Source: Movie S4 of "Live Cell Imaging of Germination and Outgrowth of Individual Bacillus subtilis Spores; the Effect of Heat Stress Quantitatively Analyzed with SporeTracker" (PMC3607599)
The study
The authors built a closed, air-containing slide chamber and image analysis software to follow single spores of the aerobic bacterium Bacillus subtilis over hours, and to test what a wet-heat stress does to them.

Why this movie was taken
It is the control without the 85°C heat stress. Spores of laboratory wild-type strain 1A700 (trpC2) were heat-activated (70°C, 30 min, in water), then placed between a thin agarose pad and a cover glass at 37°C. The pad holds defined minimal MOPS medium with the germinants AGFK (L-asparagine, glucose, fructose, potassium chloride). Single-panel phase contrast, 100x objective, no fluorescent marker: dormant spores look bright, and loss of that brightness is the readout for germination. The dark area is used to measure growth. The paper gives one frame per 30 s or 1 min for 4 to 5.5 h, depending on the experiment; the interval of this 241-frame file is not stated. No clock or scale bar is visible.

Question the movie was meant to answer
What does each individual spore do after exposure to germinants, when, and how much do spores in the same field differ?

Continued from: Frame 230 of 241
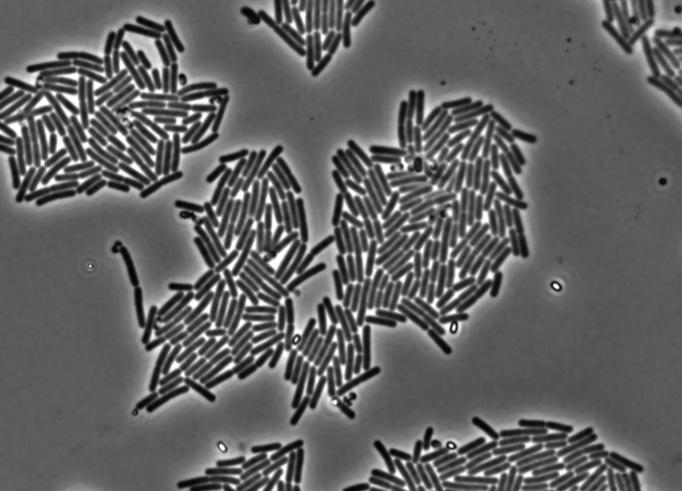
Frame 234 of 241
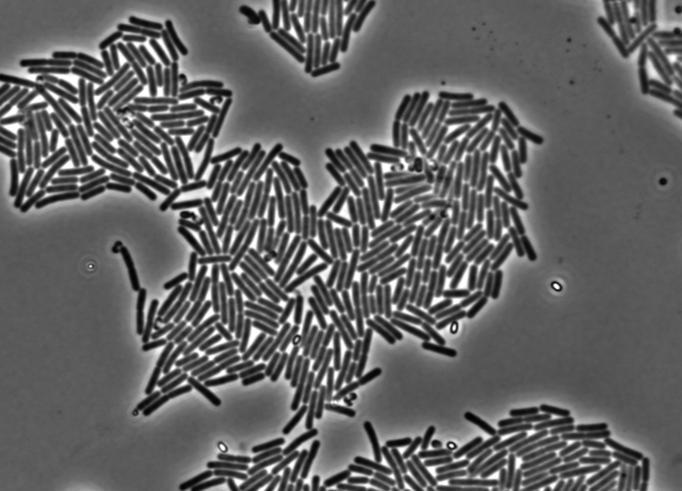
The central lineages now close the last open channel between them: cells of the merged central and lower-left group press against the central microcolony. The kinked bridging rod separates by frame 231 and its outer half swings steeply. Flanking cells tilt, and by 233-234 both fronts interlock, leaving small triangular pockets and a cleft at the top. Many cells elongating in each colony probably add up to this fast advance at the margins, since no single rod lengthens noticeably in four frames.

The same expansion brings the merged far-left and triplet colony onto the top of the central group around 233-234. The colony with the coat-like body reaches the colony below it by 234. Dark area across these sites now reports a merged population, not single spores.

The left-of-centre late pair shows a clearer offset at its joint. All five dormant spores stay ungerminated, including the enclosed one, so close contact with growing cells still has not triggered it. The top spore's rod is now curved and clearly longer, still joined to its coat-like lobe and undivided.

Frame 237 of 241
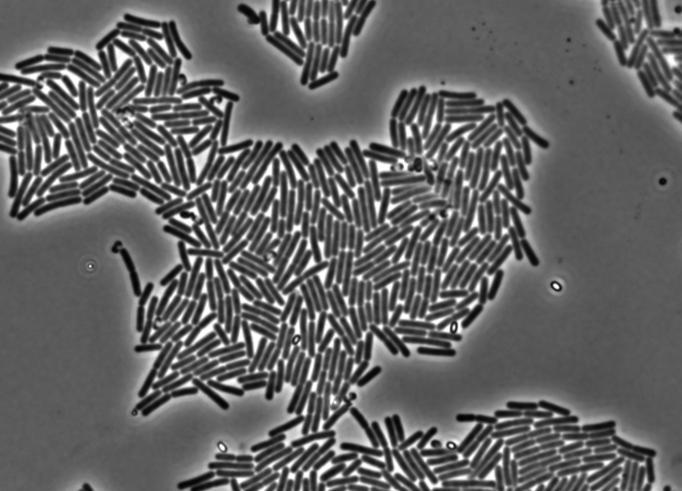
Growth now seals the central lineages into one nearly continuous monolayer. The cleft at the top of their junction narrows at frame 235 and is closed by 237, with cells from both sides lined up nearly parallel. Inside, a fan of rods folds into a tighter stack, shrinking the pocket beside it. Compression probably rotates cells into the remaining spaces; elongation over three frames is too small to fill them alone. Rods joining this group to the far-left and triplet colony tighten similarly.

At the coat left by the lower-centre spore, the rod below it swings from level to oblique between 236 and 237, as a cell from the colony below reaches it and probably pushes it.

The lower daughter of the left-of-centre late pair breaks into two angled cells by 236, while its sister stays unseparated, so separation timing differs even within this young lineage.

All five dormant spores stay bright, one now partly enclosed as rods at the central microcolony's lower right margin swing level. The top spore's single rod keeps lengthening, many generations behind its neighbours.

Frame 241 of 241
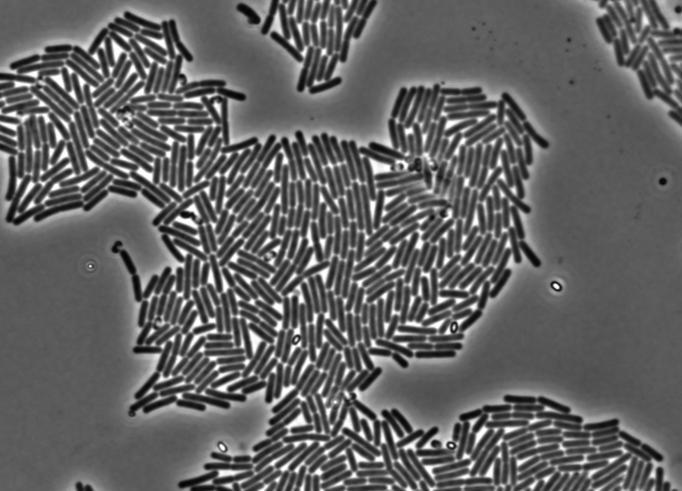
The confined population keeps growing to the end, and young lineages keep cycling: the upper, coat-bearing daughter of the left-of-centre late rod separates into two end-to-end cells by about frame 240, a few frames after its sister, and the late rod nearest the triplet shows its first joint. Older septa open too. At the central microcolony's lower right margin, oblique rods swing level and the outer one hinges into two cells by 240-241. At the neck beside the lower-centre coat, rods fan out and pack into the colony below, mostly by 239, while in the lower-left group oblique rods swing into a level stack by 241, probably as compression rotates them.

The top spore has grown out: at 241 the neighbour that touched it swings away, exposing a single curved rod about two and a half times as long as the stalled spore. By contrast, the slow germinator of the central-left pair is still a compact body among crowded rods.

All five dormant spores remain bright, including the enclosed one. They may be superdormant, with too few functional receptors, but death or poor activation could look the same. Shared medium thus produced fates from dense colonies to continued dormancy, with much divergence arising from germination lag and outgrowth delay.

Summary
Dormant spores keep dehydrated, CaDPA-rich cores until germinant receptors commit them; CaDPA loss, cortex hydrolysis and water entry then turn them phase-dark. Of 23 followed spores, 18 did this between frames 5 and 68, nearly all within a few frames; one faded over about 25. Five stayed bright throughout. After a ripening period, early germinators left their coats from about frame 51, and separations were visible by 91-106. Laggards emerged around 116-189 and first separated around 203-241. The top spore, dark since 29, swelled slowly from about 150, breached its coat around 216 and was a curved rod by 241. The slow fader never elongated. Lineages formed single-layer microcolonies, began merging around 185-189 and formed a nearly continuous central sheet by 237.

Isolated lineages doubled their dark area every 40-50 frames around 110-140, but every 22-25 by 180-200. At 30 s per frame that would be implausibly fast, so 1 min (4 h in total) is likelier. The paper's rich-medium movie of vegetative cells fits this if its interval is the same: area there first doubles in 23-29 frames.

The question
The movie answers this clearly in kind, but only partly in numbers. Most spores germinated, but at different times: three by frame 6, four around 13-16, six at 26-44, five at 50-68, and five never. Touching spores also differed. Outgrowth added separate variation: by frame 106 some lineages were dividing while at least eight germinated spores had not elongated, and by 200 dense colonies lay near single late rods. Absolute times depend on the unstated interval. Crowding hides septation times and, after about 185, individual progeny; the central cluster's spores cannot all be followed separately. A flow of loose bodies at frames 16-25 and focus changes weaken some identities. One field cannot give population fractions, and this unstressed control alone cannot show heat effects.

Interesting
1. Five spores stayed dormant, one fully enclosed by dividing cells in frame 241. Muropeptides from growing cells were reported to trigger germination through PrkC, but a later study found no appreciable germination with peptidoglycan fragments alone [PMC12288470], and these spores agree with the latter. The lack of response is certain, its cause unknown. Adding L-alanine or dodecylamine, then testing viability, could separate superdormancy from death.

2. Germination did not set outgrowth time tightly. The top spore needed about 187 frames from darkening to coat breach, while others needed tens; the one slow fader had not grown after more than 170. Damage, low reserves or slow translational restart could explain this. I am confident of the delays, not the cause. Translation reporters and richer medium would test it.

3. Growth sped up in several lineages together after about frame 150. Vegetative cells in plain minimal medium, in the paper's own movie, show no such acceleration (doubling every 80-95 frames after the first 80). Adaptation after outgrowth is possible, as is a shared change in temperature, oxygen or frame interval. A recorded clock would decide.

4. Several cells emerged curved or looped beside retained coats, and later daughters hinged apart abruptly. Coat restraint and loaded septa opened by autolysins are probable. Coat labels, membrane dye and coat or *lytE/lytF* mutants would test both.

